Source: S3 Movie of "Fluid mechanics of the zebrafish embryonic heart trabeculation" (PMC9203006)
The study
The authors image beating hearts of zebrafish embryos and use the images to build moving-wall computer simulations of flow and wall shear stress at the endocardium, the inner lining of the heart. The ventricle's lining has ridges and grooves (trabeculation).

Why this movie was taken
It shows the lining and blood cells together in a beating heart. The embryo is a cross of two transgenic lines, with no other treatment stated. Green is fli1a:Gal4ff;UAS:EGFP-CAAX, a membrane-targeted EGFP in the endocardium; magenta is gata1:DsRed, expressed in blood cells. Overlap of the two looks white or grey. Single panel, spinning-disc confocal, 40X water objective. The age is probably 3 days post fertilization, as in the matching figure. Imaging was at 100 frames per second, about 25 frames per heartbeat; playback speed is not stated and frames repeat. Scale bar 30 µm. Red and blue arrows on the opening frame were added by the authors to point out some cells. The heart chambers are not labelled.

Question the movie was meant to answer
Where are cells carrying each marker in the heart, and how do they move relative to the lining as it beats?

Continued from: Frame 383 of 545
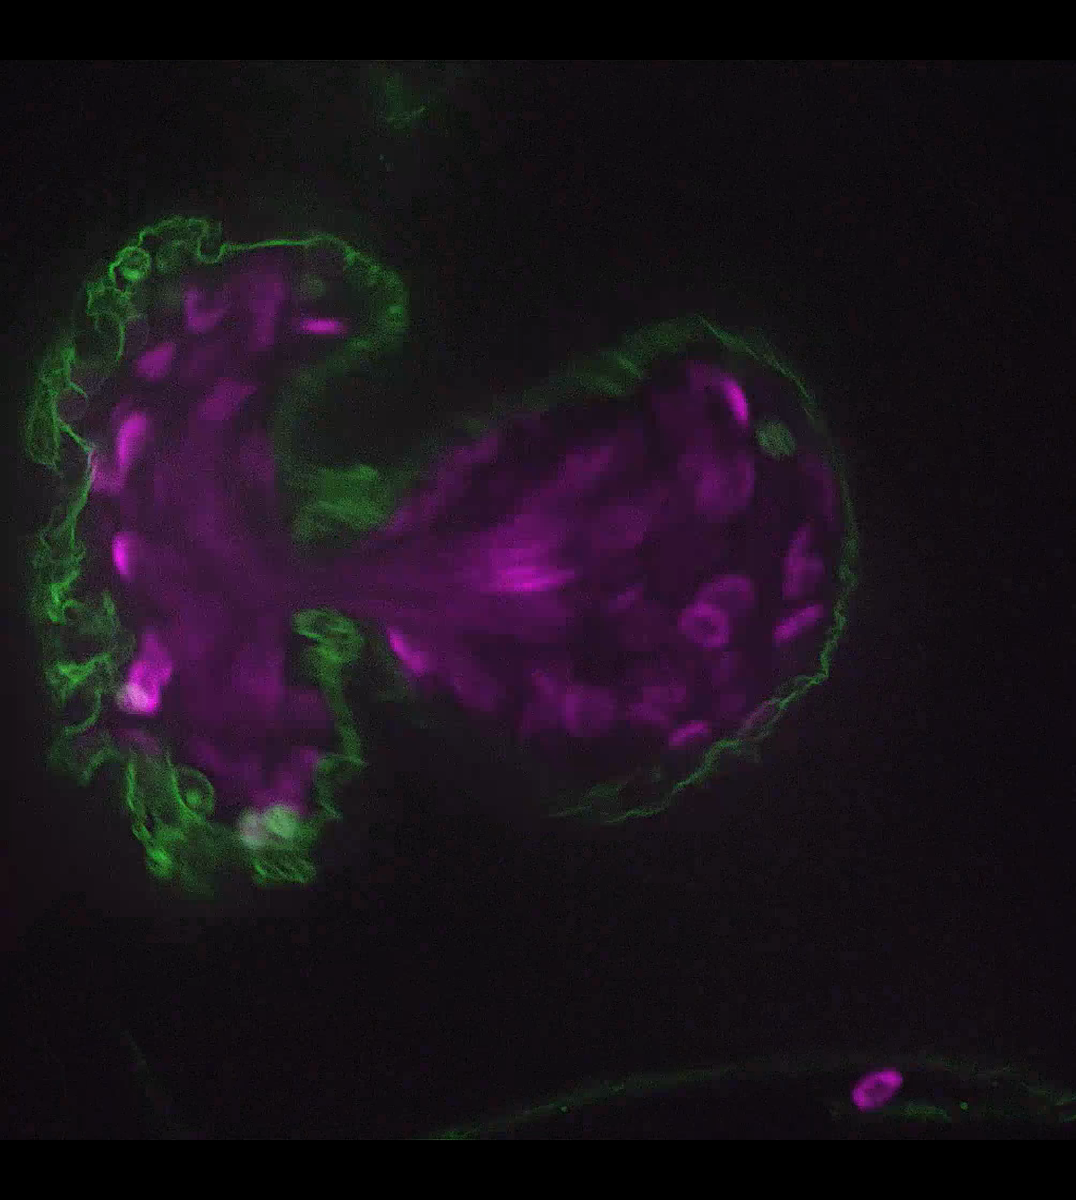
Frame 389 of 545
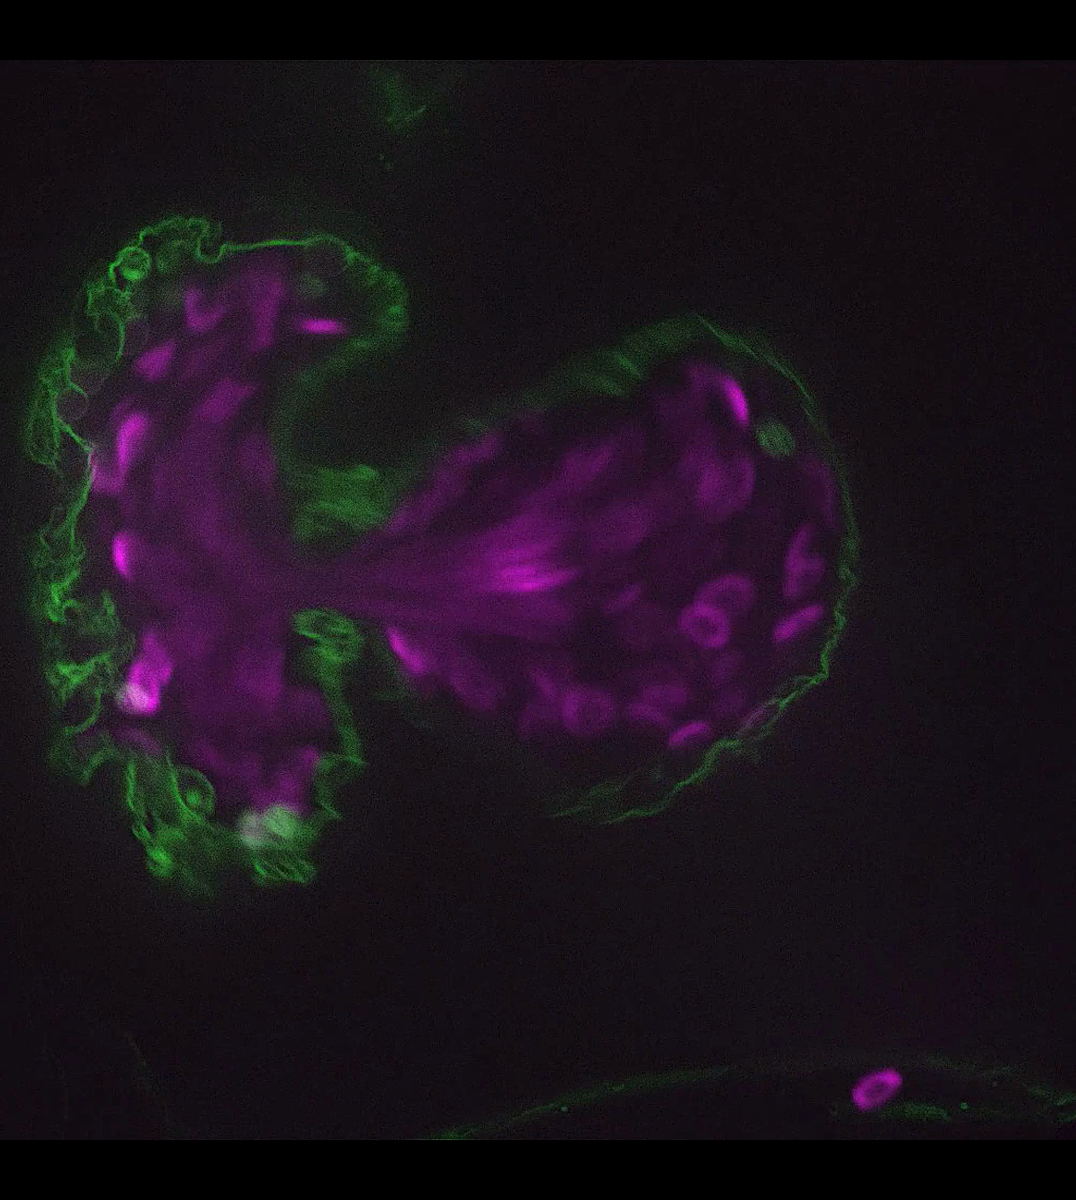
The heart has not advanced. This is the same instant of atrial contraction and ventricular filling, with even the streaked blood in the open canal unchanged, so one recorded image is again being repeated. With the previous hold, this suggests that each camera image lasts about eight movie frames, or roughly 10 ms of heart time. The contraction and start of filling seen between frames 319 and 373 would then have taken only about 60 ms, near a quarter of a beat.

Blur within this single exposure still maps relative speed. Erythrocytes smear most at the canal, where the same blood volume must pass through a narrow opening, and stay sharp near the far atrial wall and beside the trabeculated wall. The atrial EGFP-positive cell is also fairly sharp, but so are free erythrocytes near it, so sharpness cannot show whether it is attached. The hold adds nothing about retention of the ventricular labelled cells.

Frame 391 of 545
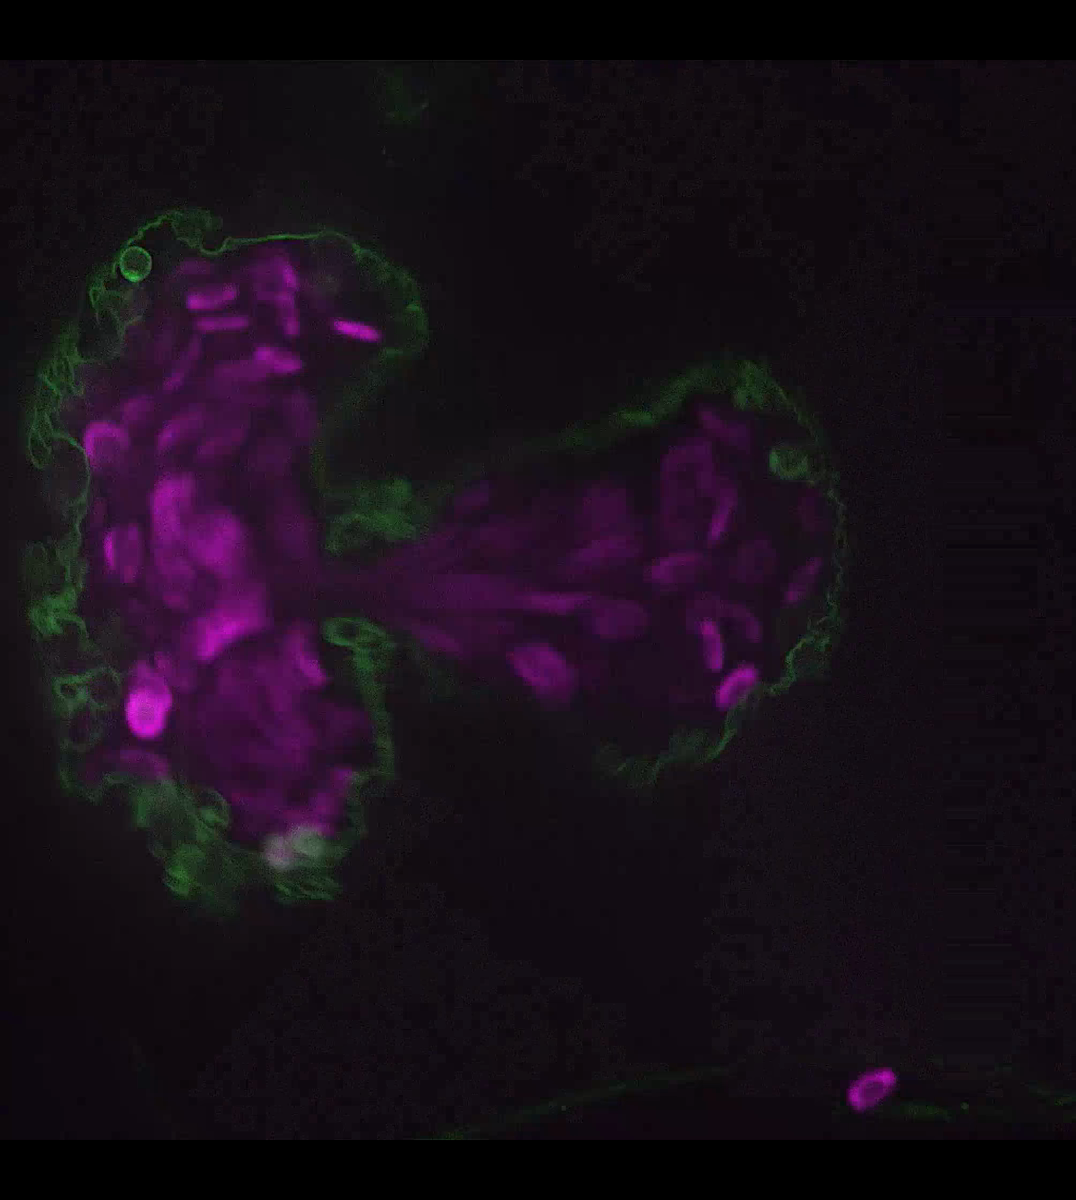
The atrium is still contracting and the ventricle still filling, but the inflow is probably past its peak. The atrial lining has closed in from both sides while the canal and the ventricle's smooth inner wall shift toward the atrium. The trabeculated wall hardly moves, so the ventricle gains room mainly on its inner side. The valve remains open and blood is still streaked at its atrial mouth, but many erythrocytes in the ventricle now show distinct outlines, as expected when the entering stream spreads and slows.

The lower labelled pair again shifts outward with its end wall, and the ring-shaped EGFP cell keeps its place as erythrocytes beside it rearrange, supporting retention. The double-labelled cell near the trabeculated wall can no longer be distinguished beside a bright DsRed cell; EGFP is dimmer everywhere, so this need not be real loss. The atrial EGFP-positive cell moves slightly away from the canal as the wall closes on it. It has not joined the outflow, but it may be attached or simply in slow blood.

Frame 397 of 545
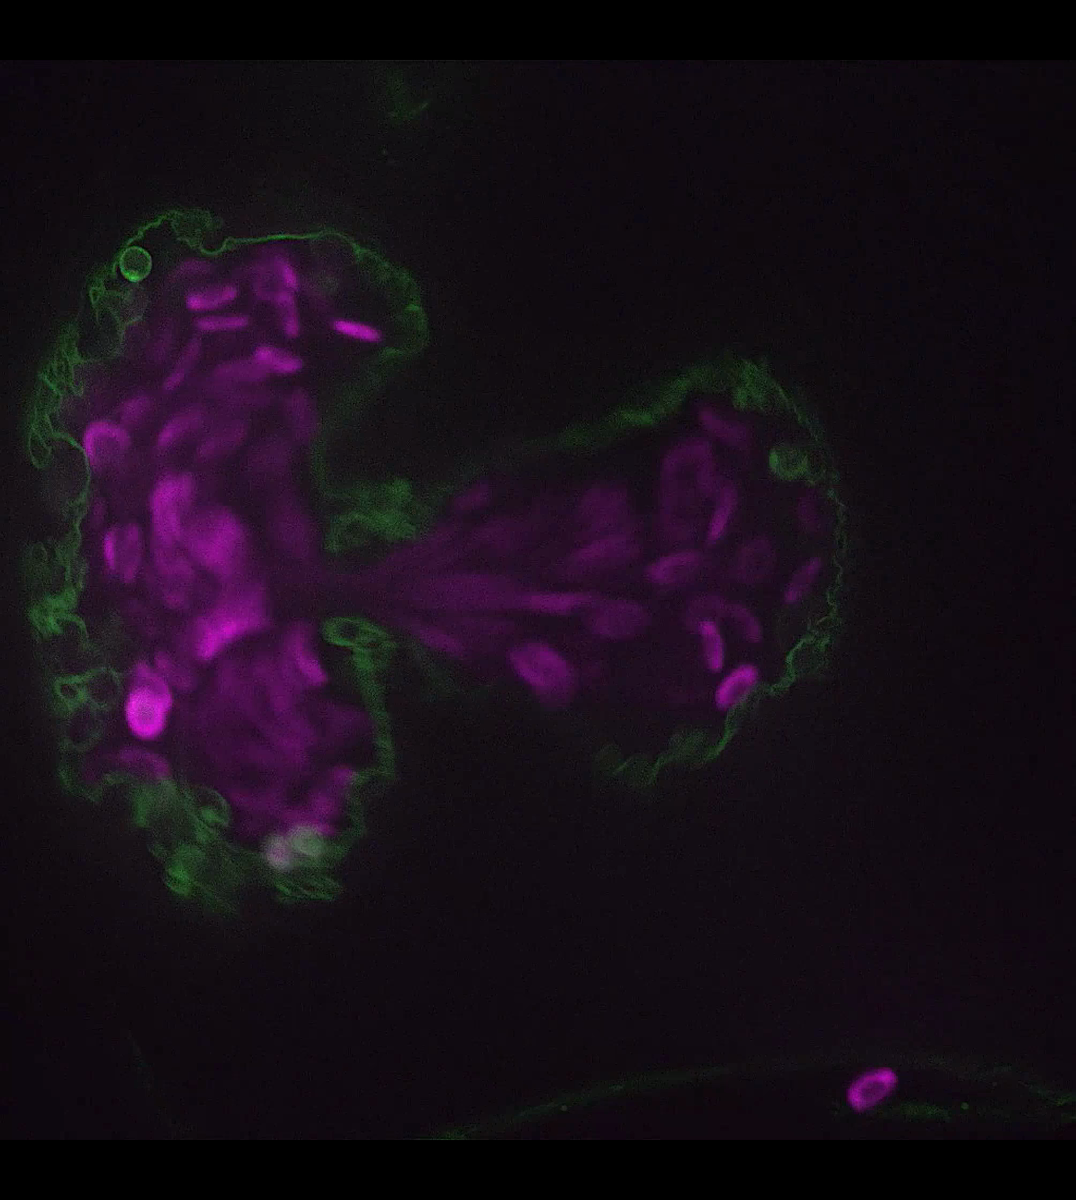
The heart has not advanced: the atrium is still contracting into the open canal, and every erythrocyte, streak and endocardial fold keeps its place. This third hold fits the estimate of about eight movie frames per camera image, so it says nothing new about whether the labelled cells are retained.

The repeated exposure does show how unevenly the ventricle is moving. Erythrocytes at its upper end and the ring-shaped EGFP cell there are crisp, so both wall and blood are slow in that region. At the lower end, the lining is smeared and the double-labelled pair is soft-edged, consistent with cells and wall moving together, although tissue slightly out of focus would look similar. The ring-shaped cell is round rather than spread flat like the endocardium around it, so it is probably lodged against the lining or loosely attached, not an ordinary lining cell.

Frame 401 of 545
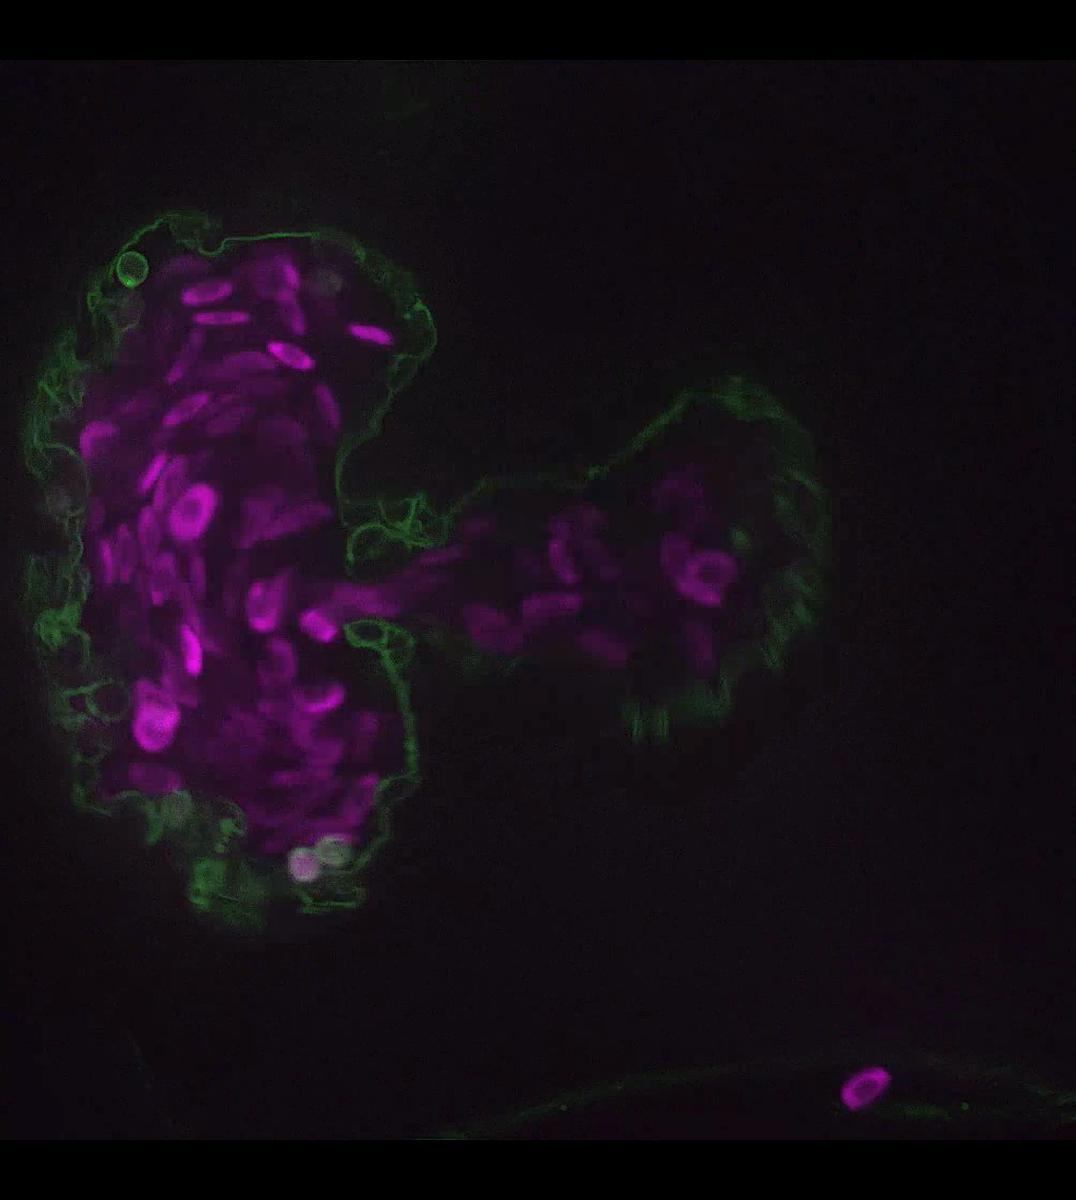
The atrium is near the end of its emptying and the ventricle is close to full. The atrial lining has drawn in further around far fewer erythrocytes, and its far wall is smeared, so it is probably still shortening. Inflow continues but has slowed: blood still spans the open canal, yet individual cells can be made out at its ventricular mouth. The canal and smooth ventricular wall shift farther toward the atrium, while the trabeculated wall stays nearly still. Many erythrocytes now lie along that wall, consistent with inflow turning to run beside it.

The lower labelled pair, now resolved as two touching round cells with different DsRed strength, again moves about as far as the neighbouring lining, strengthening the case for attachment or trapping. The ring-shaped cell barely moves, but so do nearby erythrocytes, making it weak evidence.

The round atrial EGFP cell has left its place by the wall, and a smaller EGFP spot lies about 15 µm farther in. The spot may be part of the same cell, swept there by blood or drawn inward by a wall above or below this plane, or it may be a different cell, so it does not decide between circulation and attachment.

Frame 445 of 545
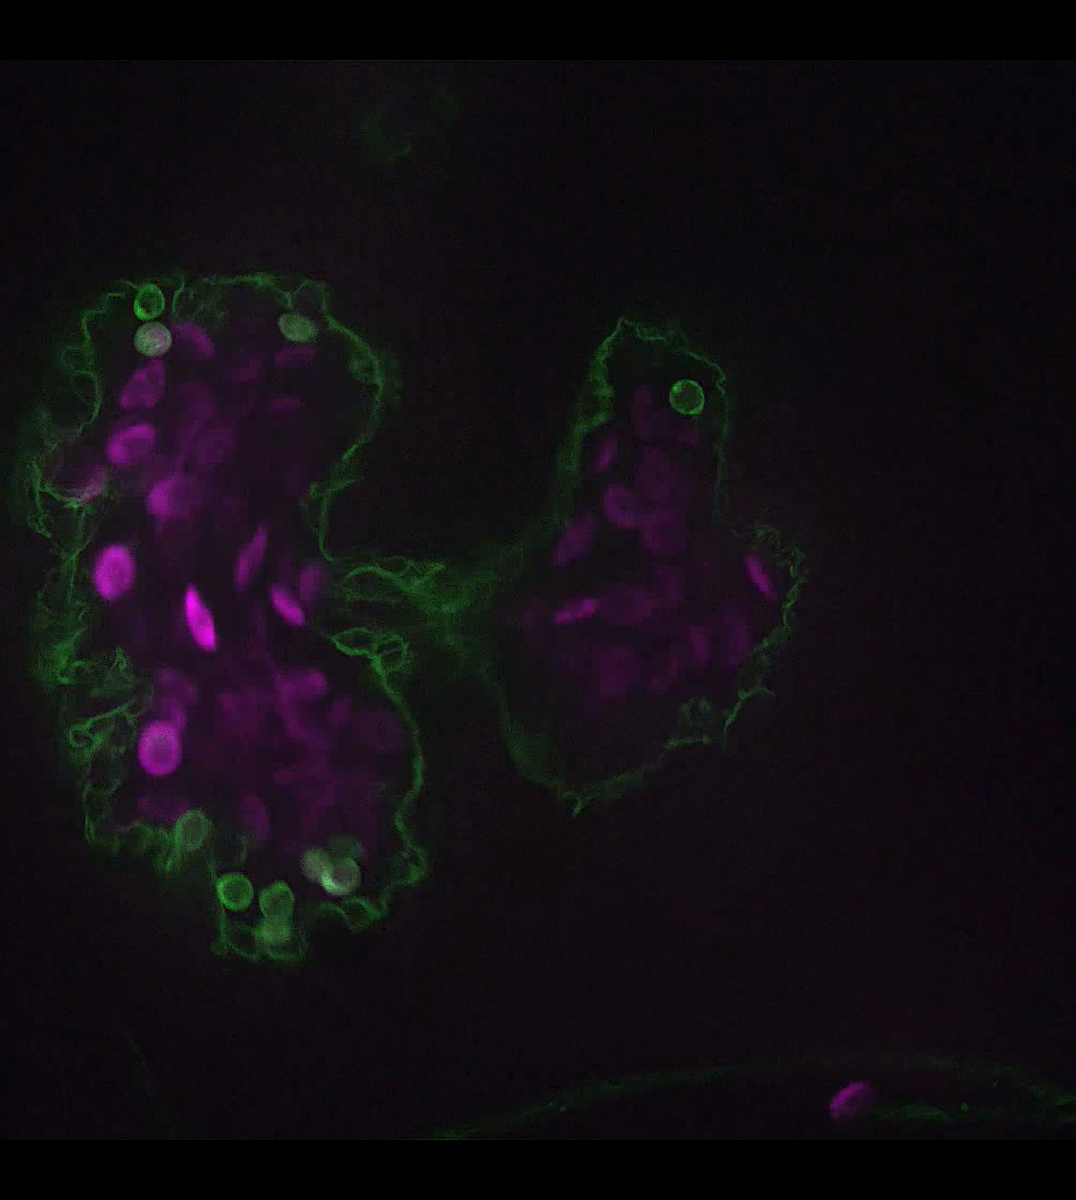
The heart has switched phase: the atrium finishes emptying, the canal closes, and the ventricle begins to contract as the atrium refills. The atrium first narrows around only a few erythrocytes, the streaks in the canal vanish, and the last cells through stall at its ventricular mouth. The canal then narrows to a blood-free neck, and no erythrocyte is seen going back, so the valve is probably holding. The atrium nevertheless widens and gains many cells, which must come from its venous inlet, outside this plane. Meanwhile the upper end of the ventricle draws in and its lumen narrows.

The upper ring-shaped cell descends with the lining, and a double-labelled cell reappears beside it. The lower labelled cluster and the EGFP-only cells stay or return near their end wall while erythrocytes reshuffle. Persistence through filling into the next contraction strengthens retention, whether by attachment or trapping.

A full-sized, round EGFP cell is again sharp beside the atrial wall, with no obvious DsRed. Such cells are rare here, so it is probably the one seen before the atrium emptied, left behind while nearly all erythrocytes passed on. That favours holding over circulation, but its identity through the emptying is not certain.

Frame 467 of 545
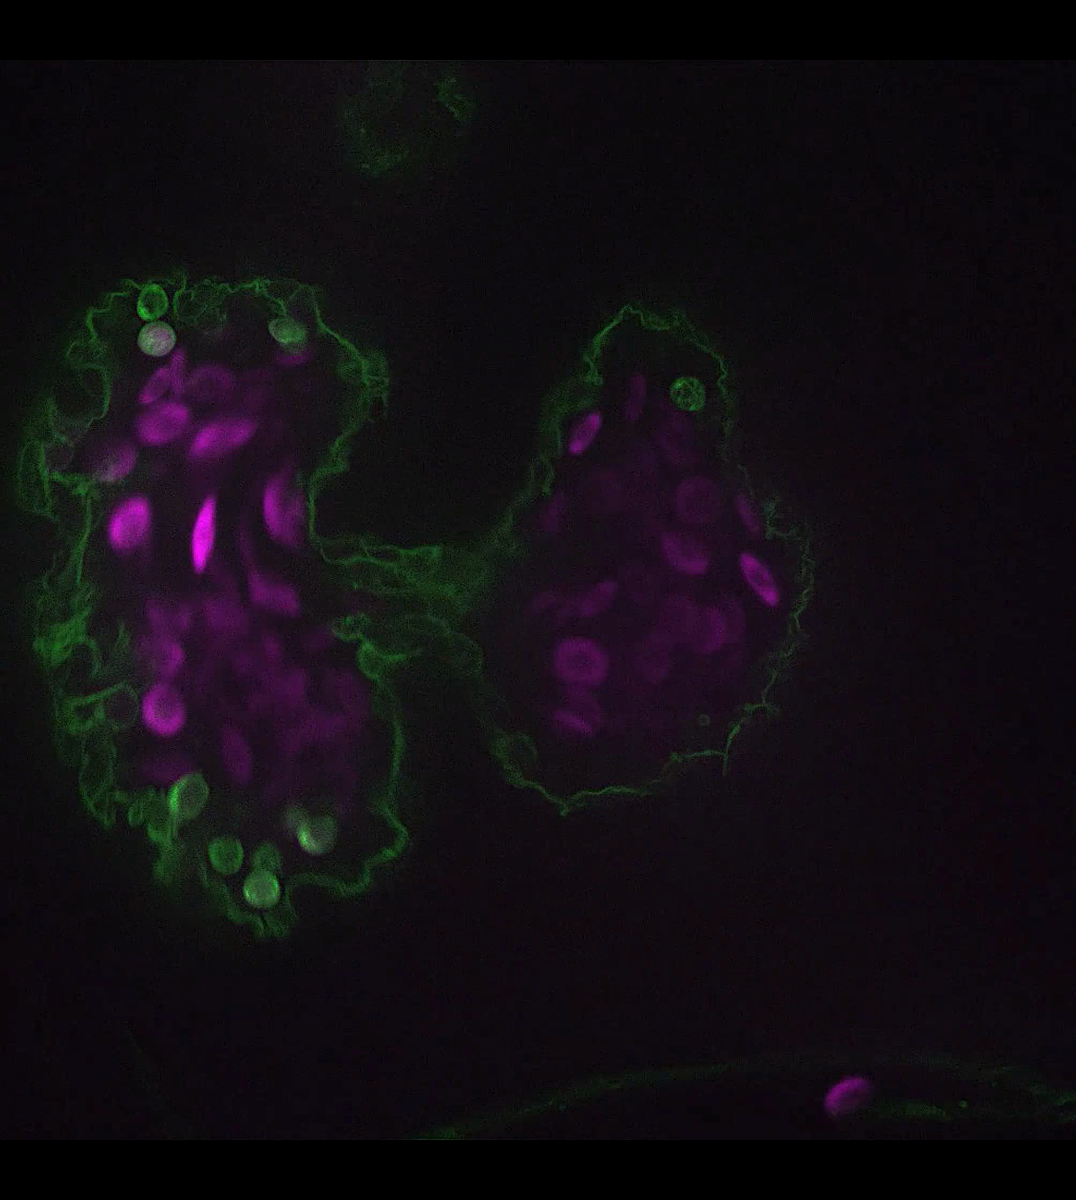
The ventricle is contracting and pushing its blood toward its upper end while the atrium keeps filling. The lower end wall rises, and central erythrocytes travel up the lumen, one spindle-shaped cell by more than its own length, so the outflow probably lies near the upper end, outside this plane. This takes only two image updates, roughly 20 ms. The leaflets shift and a gap remains visible in the canal, but no erythrocyte flows back. The valve is probably preventing reflux, although a seal is not visible. Meanwhile the atrial lining spreads outward and more erythrocytes appear inside.

The upper double-labelled and EGFP cells hardly move as erythrocytes advance toward them, which is the clearest support yet for retention by attachment or trapping. The lower cluster rises with its wall, but a nearby erythrocyte rises about as far, so that movement is weak evidence.

The atrial EGFP cell moves only about 1 µm during filling while erythrocytes farther in change places, which again favours its being held; slow blood near the wall remains an alternative.

